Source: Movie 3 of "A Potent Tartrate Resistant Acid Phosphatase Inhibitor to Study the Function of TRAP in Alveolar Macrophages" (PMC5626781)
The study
The authors study TRAP in lung macrophages, test gold(III) compounds as TRAP inhibitors, and ask whether TRAP activity has a role in macrophage movement over osteopontin, a TRAP substrate.

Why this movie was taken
It is one of four live-imaging conditions (with or without RANKL, with or without the gold compound AubipyOMe). By the text, this one shows mouse RAW264.7 macrophages on osteopontin-coated chamber slides, pretreated with RANKL (200 ng/ml, 48 h) to induce TRAP, then filmed with AubipyOMe (80 nM); the frames carry no treatment label. Zymosan (1%) was present to stimulate movement. Cells are labelled with CFSE (green) and imaged by confocal microscopy overnight. The bright green balls appear to be tracking-software (Imaris) markers; lines are cell tracks coloured by time, blue early to red late, and are already drawn in the first frame. Single panel with a grid. Pictures were reportedly taken every 10 min; the printed clock runs from 0:00 to 13:15 (h:min). Scale bar 100 µm.

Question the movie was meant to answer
How much, and how far, do RANKL-pretreated macrophages move on osteopontin when AubipyOMe is present?

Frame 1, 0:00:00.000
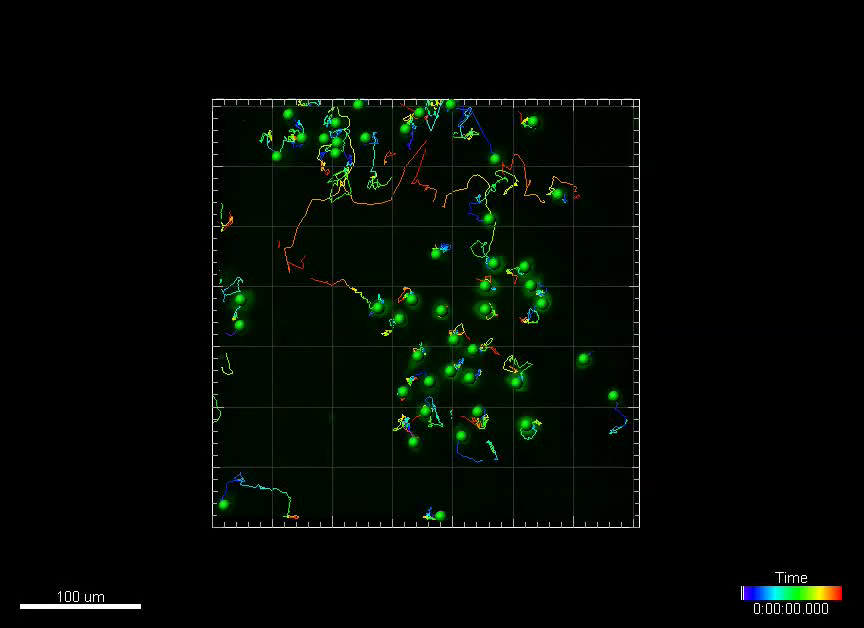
These RAW264.7 macrophages adhere to osteopontin, a phosphorylated matrix protein that macrophages generally grip through integrins and CD44. To crawl, a cell must extend actin-rich protrusions, form new adhesions at the front and release old ones at the rear, so its speed depends on how tightly it holds the substrate. RANKL pretreatment, which pushes these cells toward an osteoclast-like program, was used to raise TRAP. In other work, TRAP strips phosphates from osteopontin and weakens cell attachment, which could free cells to move. AubipyOMe should block that step, while zymosan, a yeast-wall particle sensed by receptors such as Dectin-1 and TLR2, supplies the stimulus to move.

At time zero, roughly 45 tracked macrophages sit mostly as separate cells, in a loose central group and a tighter one at the upper edge, with CFSE haloes visible around many markers. The markers hide cell shape, so polarity and protrusions cannot be judged. The pre-drawn tracks preview the outcome: many central cells will stay within a few tens of micrometres, repeatedly turning, while a few will travel much farther. Such restricted wandering would fit strong adhesion under TRAP inhibition, but only the companion conditions can test that.

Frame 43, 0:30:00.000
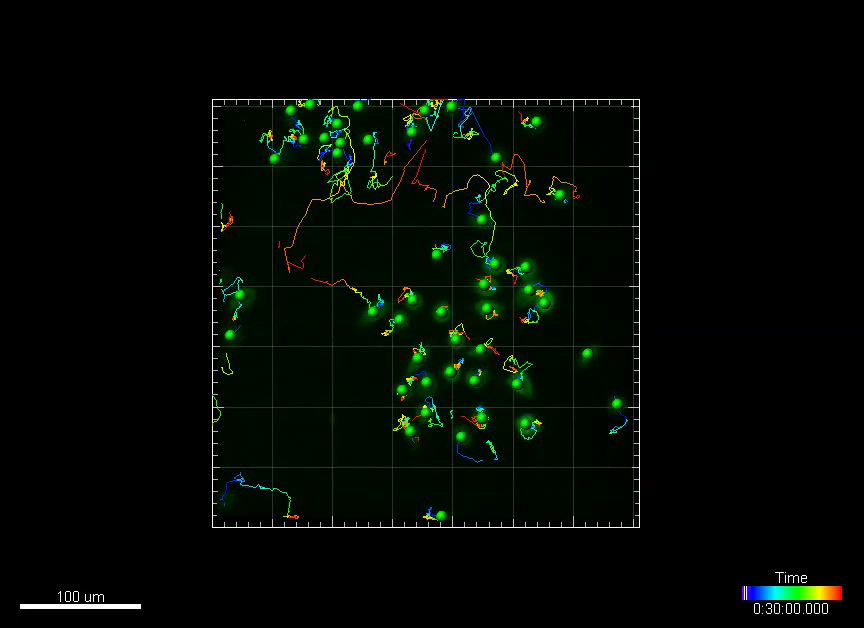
Over the first half hour the macrophages stay attached and shuffle, and the population divides into near-stationary and slowly crawling cells. Most in the central group shift by only a few micrometres. A few go farther: one of the pair at the left edge moves about 12 µm, picking up pace toward the end, and one low in the central group moves about 9 µm. The fastest averages roughly 0.4 µm/min by the clock, or half that if pictures really were 10 min apart, since the clock advances in 5-min steps.

Neighbours head in different directions, which argues against stage drift and against a shared chemotactic gradient. Probably each cell polarises on its own, with rear release limiting most of them. Differences in RANKL response, zymosan contact or TRAP inhibition could explain the spread.

The lower-left cell loses its marker, but faint CFSE remains and its track continues later, so this is probably a tracking gap, not detachment.

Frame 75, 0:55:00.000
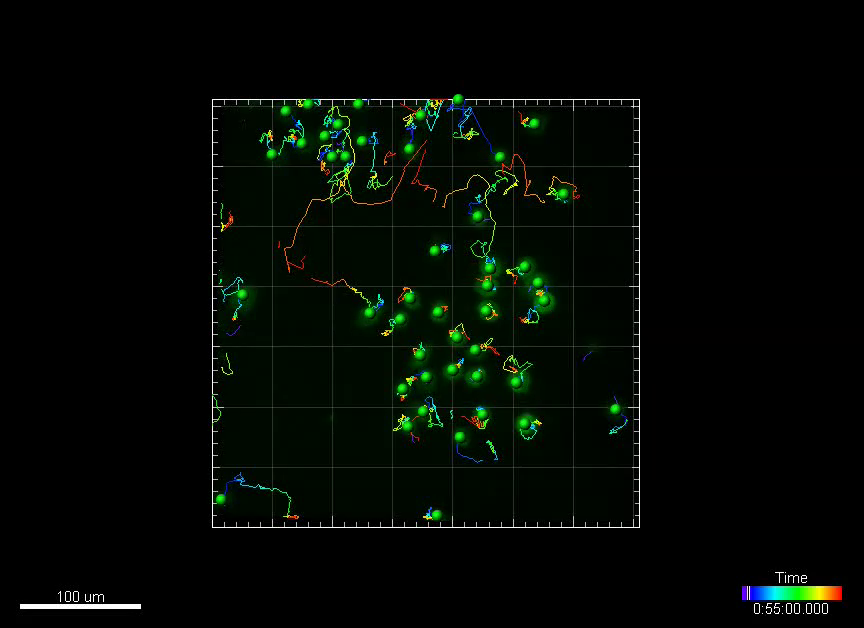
Over these 25 minutes most macrophages keep probing without getting far, while a few travel enough to show that their crawling machinery still works. Most of the central group shifts only about 1 to 5 µm. Near the upper edge, one cell moves about 15 µm, averaging roughly 0.6 µm/min by the clock, and a cell in the right-hand cluster advances about 9 µm past its neighbour. Small shifts with little net progress would fit cells that extend and retract protrusions but rarely complete rear release, perhaps because osteopontin grip stays firm with TRAP inhibited. Weak polarity would look similar, since cell shape is hidden.

The lower-left cell's marker returns close to its remaining CFSE, supporting a tracking gap. The faster left-edge cell and an isolated right-hand cell lose their markers. Faint CFSE persists near the latter's track, favouring lost detection over detachment; the left-edge cell's fate is unclear. Lost tracks shorten measured displacement, so they should not count as arrest.

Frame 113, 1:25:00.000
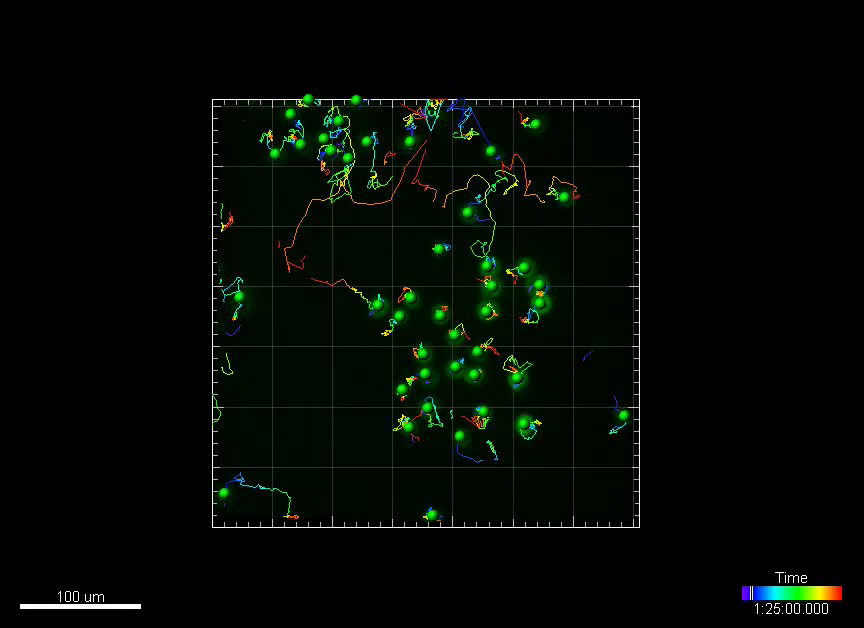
Individual macrophages now take turns crawling and pausing while most of the population stays anchored. The cell at the left side of the central group travels about 9 µm, nearly all in the first 15 minutes, then stalls. A cell above the group barely moves at first and covers most of its roughly 8 µm later. An isolated right-hand cell and one near the upper edge also advance 8 to 9 µm, about 0.3 µm/min by the clock. Most central cells shift 5 µm or less.

This staggered timing argues against a common trigger. It would fit each cell intermittently building a dominant front and freeing its rear, then re-anchoring. TRAP inhibition might lengthen the anchored pauses by preserving phosphorylated osteopontin, but stop-and-go crawling does not require it.

The closely spaced cells on the right remain neighbours, with no clear fusion despite RANKL priming. Two upper-edge markers disappear, probably through lost detection or exit from view, so neither shows detachment.

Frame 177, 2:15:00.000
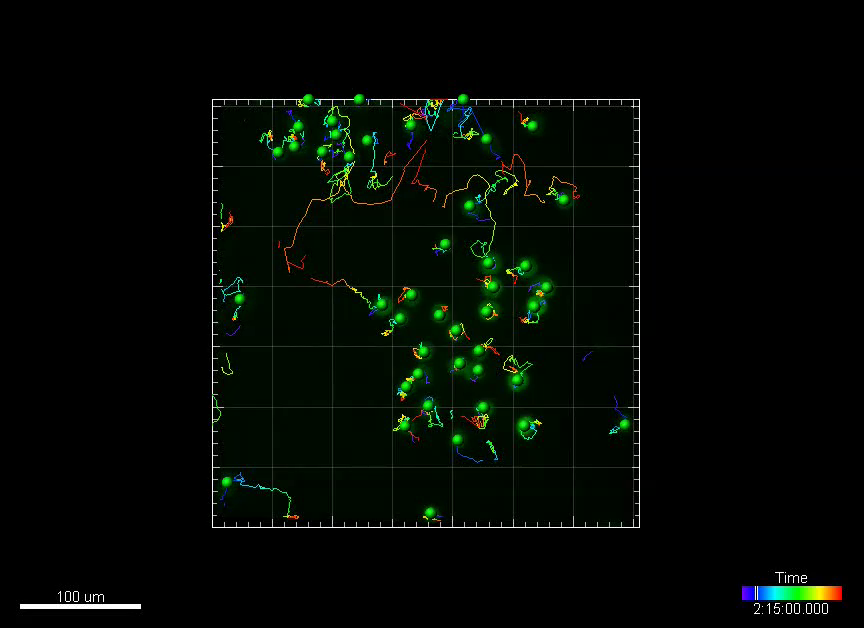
Most macrophages stay anchored while a minority now crawl steadily enough to gain ground, so persistence of direction, as well as speed, separates the two behaviours. Near the upper edge, one cell advances about 14 µm in a nearly straight line, about 0.3 µm/min by the clock. The lower-left cell moves about 10 µm, more gradually than in bursts. By contrast, a cell above the central group holds still until about 1:50, then shifts about 6 µm. Steady travel probably reflects a stable actin-driven front with rear release keeping pace; longer pauses would follow if either fails. AubipyOMe evidently does not abolish crawling, though slowing cannot be judged without the untreated condition.

Neighbours behave independently: two cells in the right-hand cluster separate by several micrometres, while a pair at the left of the central group draws closer. Neither pair shows fusion. An upper-edge marker reappears and moves toward the border, supporting lost tracking or travel across the field edge over detachment.

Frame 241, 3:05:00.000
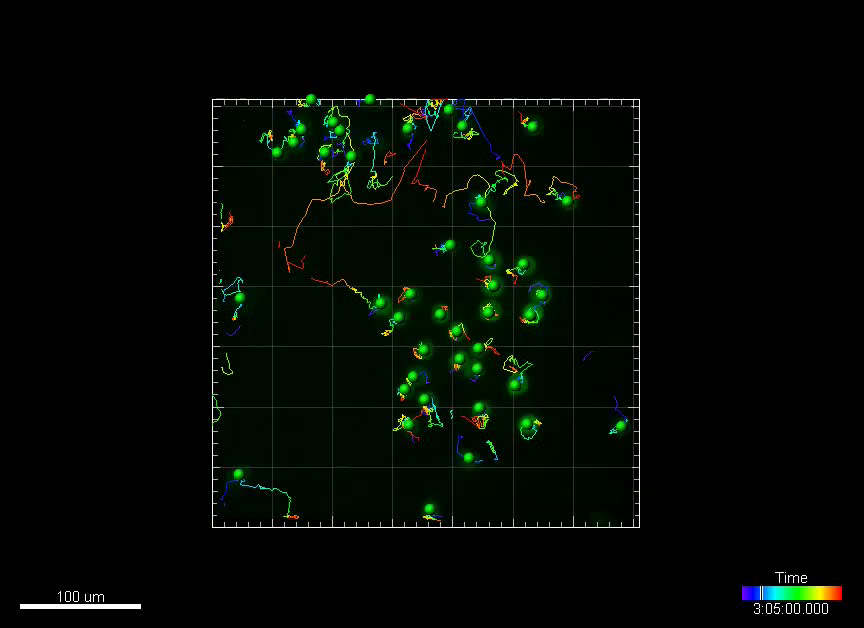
Most macrophages remain anchored, but the mobile minority now runs far and turns without losing grip on osteopontin. The longest run is near the upper edge: between 2:15 and 2:45 one cell heads almost straight for the border, covering about 28 µm at a steady 0.9 µm/min by the clock. Its CFSE halo travels with the marker and fades behind it, so the cell body itself moves, probably behind one stable actin-rich front with matched rear release. After 2:45 markers at the border jump by nearly 20 µm in one step, so its exit or a swapped identity cannot be separated.

The cell below the central group travels about 17 µm net, first straight away from the group and then sideways after 2:40, while the lower-left cell gains about 12 µm gradually. Above the group, another covers about 5 µm between 2:30 and 2:40, then slows, which would fit sudden rear release followed by re-anchoring. AubipyOMe thus leaves both sustained and burst-like crawling possible.

The two right-hand cells that had separated shift about 8 µm in the same direction while keeping their spacing; weak mutual contact or coincidence could explain this. The pair at the left of the central group draws to about 12 µm yet remains two tracked cells, with no evidence of fusion.

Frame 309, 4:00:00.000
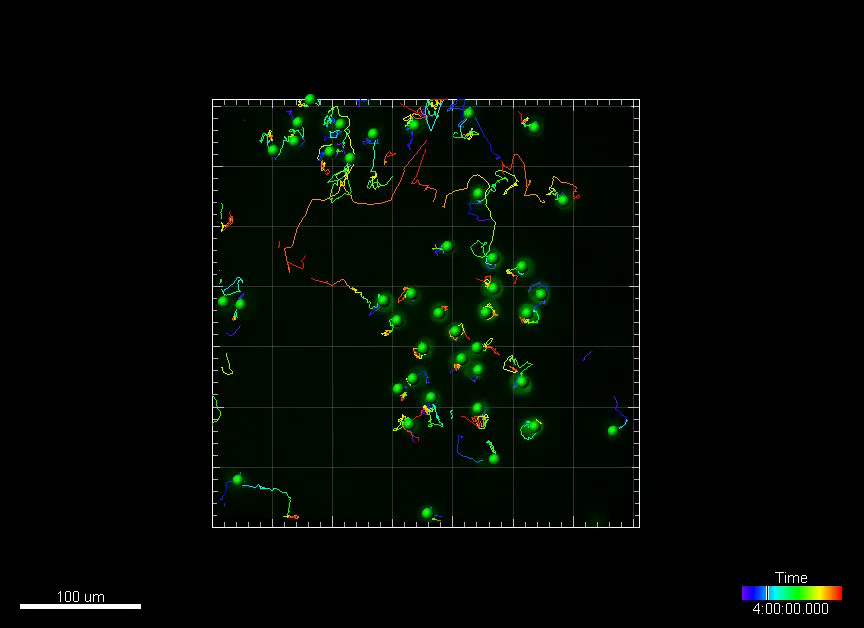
The macrophages that were running slow down while the rest stay anchored, so these runs give way to pauses under AubipyOMe. The lower-left cell, which travelled about 12 µm in the last interval, now gains only about 5 µm. Below the central group, the fast cell covers roughly 9 µm by 3:25, then nearly stalls. Other cells start late: one above the group stays put until about 3:40, then sets off for some 7 µm roughly at right angles to its earlier sideways run, while another at the group's lower right shifts mainly after 3:35. The crawling machinery seems to reset repeatedly, probably because a leading front collapses or a rear adhesion holds, and a new front forms elsewhere.

By 3:50 the fast cell has a second marker about 9 µm away, and by 4:00 only that one remains. A tracking handover seems likeliest; a neighbouring cell or division is possible, but neither is shown. The closely spaced left-central pair moves slightly apart, further weakening the case for fusion. The left edge again has two markers, favouring lost detection there over detachment.

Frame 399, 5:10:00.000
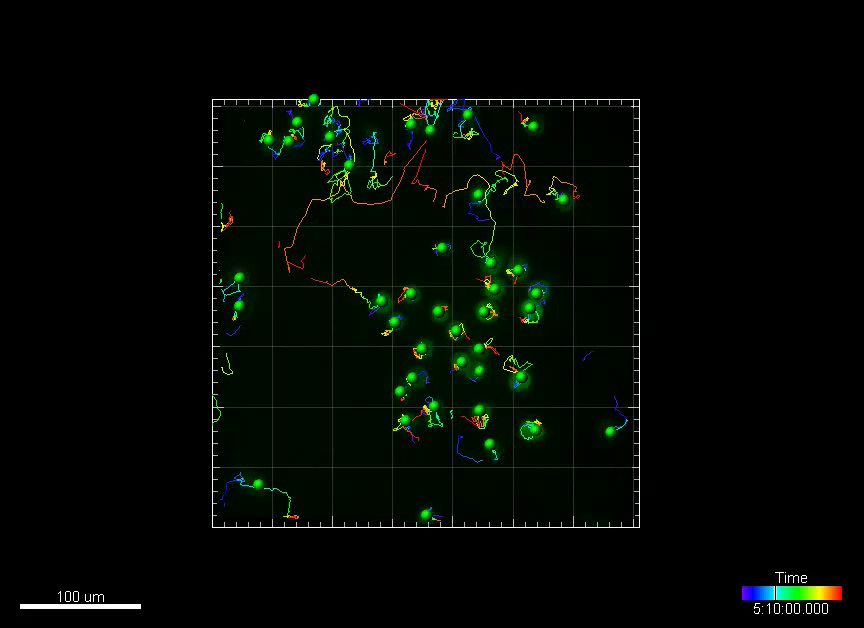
Anchored macrophages resume directed crawling without any common trigger, so the slowing seen in the last interval was a pause rather than lasting arrest. The lower-left cell barely moves until about 4:35, then covers roughly 14 µm by 5:00, about 0.55 µm/min. The cell below the central group turns back toward it, making much of its 13 µm move between 4:45 and 5:00. At the left edge, one cell travels about 25 µm, more steadily, and leaves its neighbour. Most central cells shift less than about 4 µm.

Renewed runs probably begin when a new actin-rich front wins out and rear adhesions let go. AubipyOMe might prolong the waiting, but it leaves this restart intact.

A cell first marked at the upper border around 4:35 moves some 25 µm inward by 5:10, supporting traffic across the field edge. Below the group, the single continuing marker favours the earlier tracking handover over division. Two cells in the right-hand cluster draw closer yet remain separate, with no sign of fusion.

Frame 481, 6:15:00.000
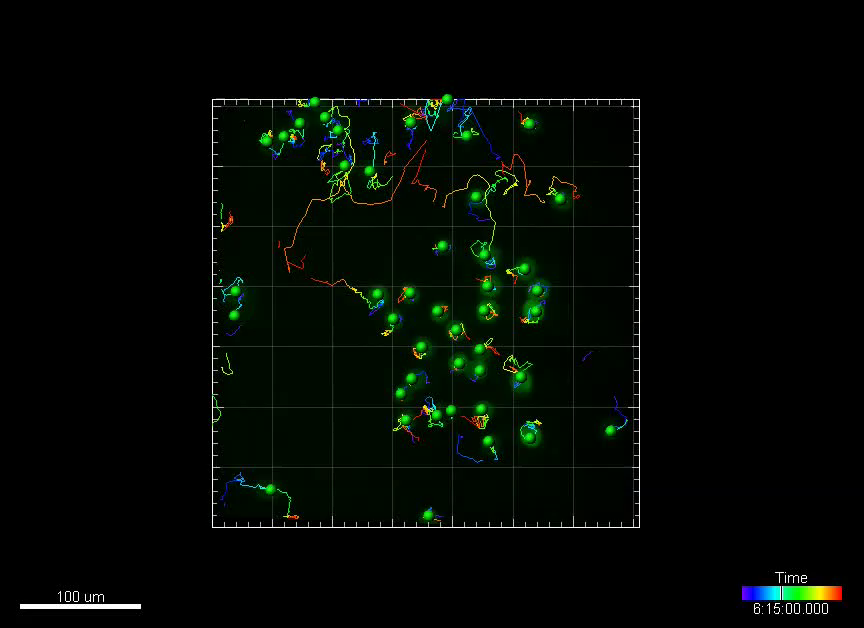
Anchored macrophages keep resuming crawling after long waits, so AubipyOMe still permits repeated pause-and-restart cycles. The lower-left cell first edges forward about 6 µm, slips back by 5:45, then crawls some 9 µm forward by 6:15 at a gradual 0.3 µm/min, which fits a weakly anchored front that recoils before a later one holds. The left-edge pair and a cell below the right-hand cluster also shift mainly after 5:45, by about 7 to 12 µm, while most central cells move less than 5 µm. The late timing partly coincides, but directions differ and many cells stay put, so stage drift or a shared cue is unlikely. Tension probably builds as a front pulls forward until rear adhesions yield.

In the upper group, a cell whose marker lapses briefly at 5:10 then runs about 25 µm away from the border, mostly after 5:35, with its CFSE moving along. The cell that had come in from the border appears to go back to it by about 5:40, although a swapped identity could mimic part of this. Another marker appears about 12 µm from a cell low in the central group by 6:05. Late or split detection is likelier than division, since no dividing cell is resolved. The neighbours in the right-hand cluster move apart again, without fusing.

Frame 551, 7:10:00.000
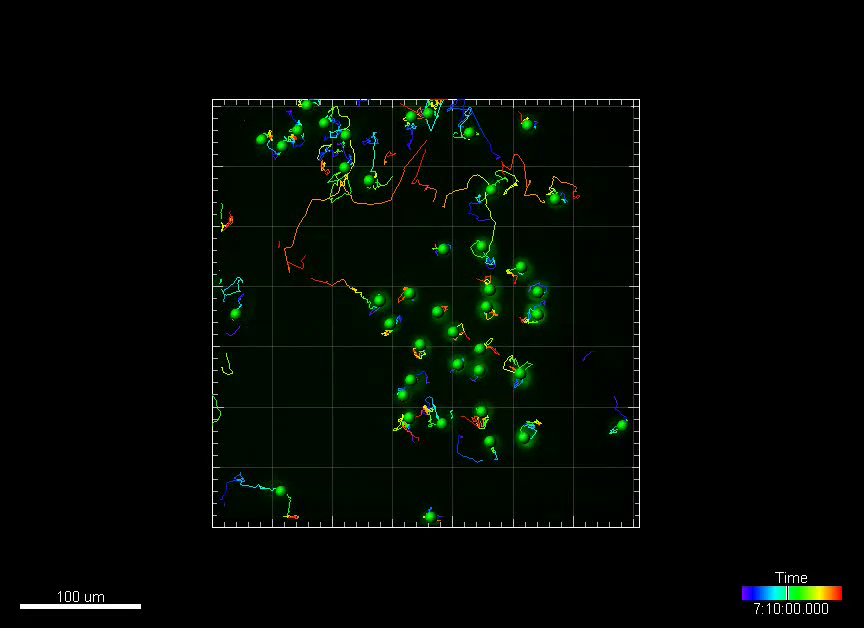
Long-anchored macrophages again break into brief runs while most stay put, so the pause-and-restart pattern continues under AubipyOMe. Three widely separated cells, one above the central group, the isolated right-hand cell and the lower-left one, creep at first and then make most of their 8 to 13 µm net moves. The first covers about 10 µm between 6:50 and 7:00, the right-hand cell starts only around 6:55, and the lower-left cell moves more gradually from about 6:40. All three head roughly the same way, but most central cells shift under 5 µm, which argues against stage drift. Their similar timing weakens the idea of fully independent triggers, though three cells could coincide by chance. Rear adhesions yielding to built-up tension would explain the sharper starts.

One left-edge cell moves toward the border and loses its marker by 6:50, probably leaving the field.

Low in the central group, the marker that appeared by 6:05 nears its neighbour and vanishes after 7:00. Its short life makes split detection of one cell plausible; fusion of two RANKL-primed cells is possible but not shown.

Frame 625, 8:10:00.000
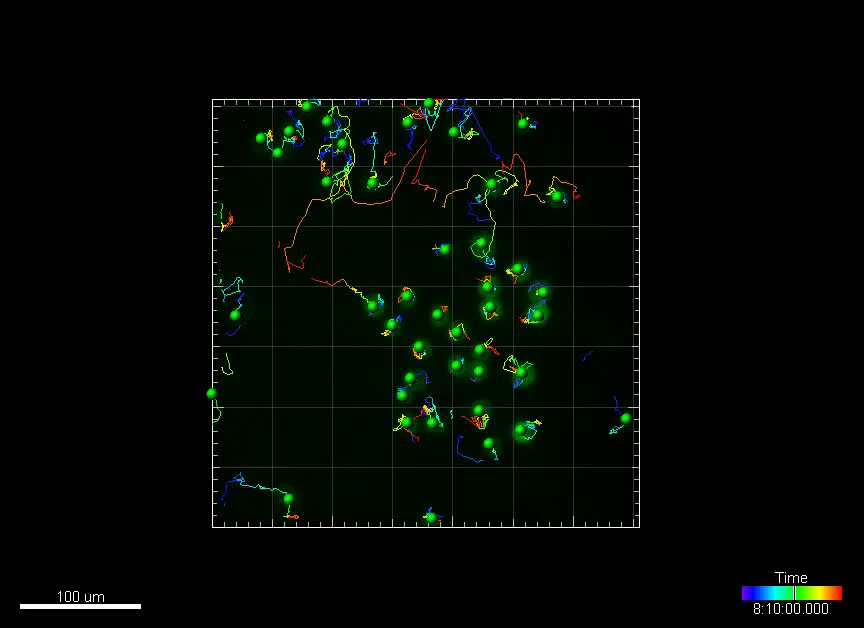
The mobile minority keeps crawling in mixed styles while most macrophages hold their grip on osteopontin. A cell near the upper edge holds almost still until about 7:45, then covers about 19 µm, the last 12 µm in 10 minutes (roughly 1.2 µm/min by the clock). This would be among the fastest bursts so far, although a swapped identity in this crowded group remains possible. The isolated right-hand cell turns back and gains about 7 µm gradually, while the lower-left cell advances about 9 µm, mostly after 7:30. Most central cells shift under 4 µm. Mixed directions and timing weaken the shared trigger I considered last time and favour each cell's own balance of front protrusion and rear release, which AubipyOMe slows at most partly.

Low in the central group, one cell steps about 8 µm toward its neighbour, mainly after 7:45, without fusing. A left-edge marker returns at the border by 7:15 and is lost again by 8:10, so last interval's exit may have been only partial or a detection gap.

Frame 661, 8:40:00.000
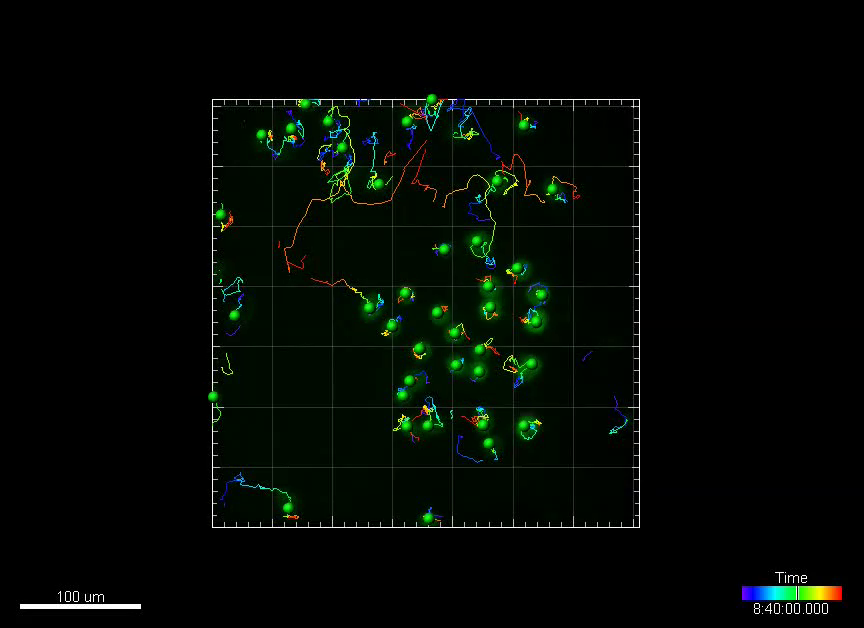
A macrophage in the upper group now gives back the ground it gained in its last burst, while most of the population keeps its grip on osteopontin. It returns about 18 µm in 25 minutes, most of it by 8:25, before its marker is lost. A front that failed to anchor, with the cell drawn back to its old adhesions or to a new front behind, would fit; a swapped identity in this crowded group remains possible.

Elsewhere movement is sparse. A cell at the lower right of the central group stays almost still until about 8:30. By 8:40 its marker has moved about 11 µm, over 1 µm/min by the clock. The lower-left cell shows a similar wait, then shifts about 7 µm. The two move in different directions, which argues against stage drift, and abrupt rear release would explain both. A jump of about one cell width could also be the tracker re-centring on a spread cell. Low in the group, another cell instead creeps about 12 µm steadily, so gradual crawling also persists under AubipyOMe. Most central cells move under 4 µm.

The isolated right-hand cell loses its marker early, and its drawn track shows no later segment. Several upper-edge markers also disappear. Lost detection is likelier than detachment, but long-range movement may be undercounted. A marker reappearing at the left edge supports interrupted tracking or border crossing.

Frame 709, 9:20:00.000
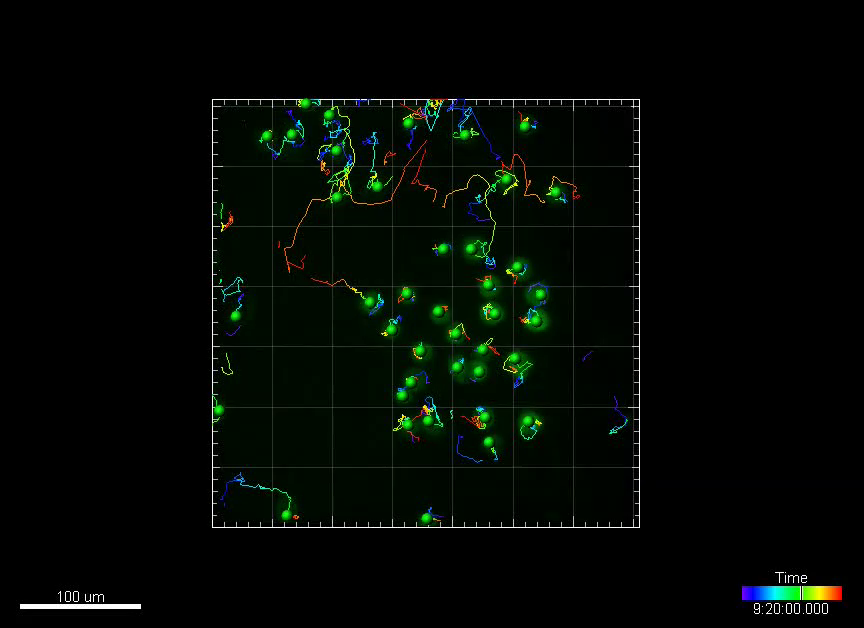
Some macrophages now give back ground they have just gained, so protruding or shifting does not always become lasting travel. The cell at the lower right of the central group, which jumped about 11 µm by 8:40, moves some 14 µm back across the group's edge, mostly after 9:00. A cell below it steps out about 7 µm by 8:50 and then partly returns. A new front probably forms but fails to anchor, so a rear that is still attached recoils or a competing front takes over. Firm osteopontin grip under TRAP inhibition could favour this, but a marker wandering over a spread cell could mimic it.

Elsewhere, cells near the upper edge and at the left border gain about 8 to 12 µm, while most central cells shift under 5 µm. One marker appearing below the upper group at 8:50 moves about 12 µm by 9:05, then stalls. Its source is unclear, and recovered tracking is likelier than division. Another left-edge marker disappears, leaving that cell's fate open.

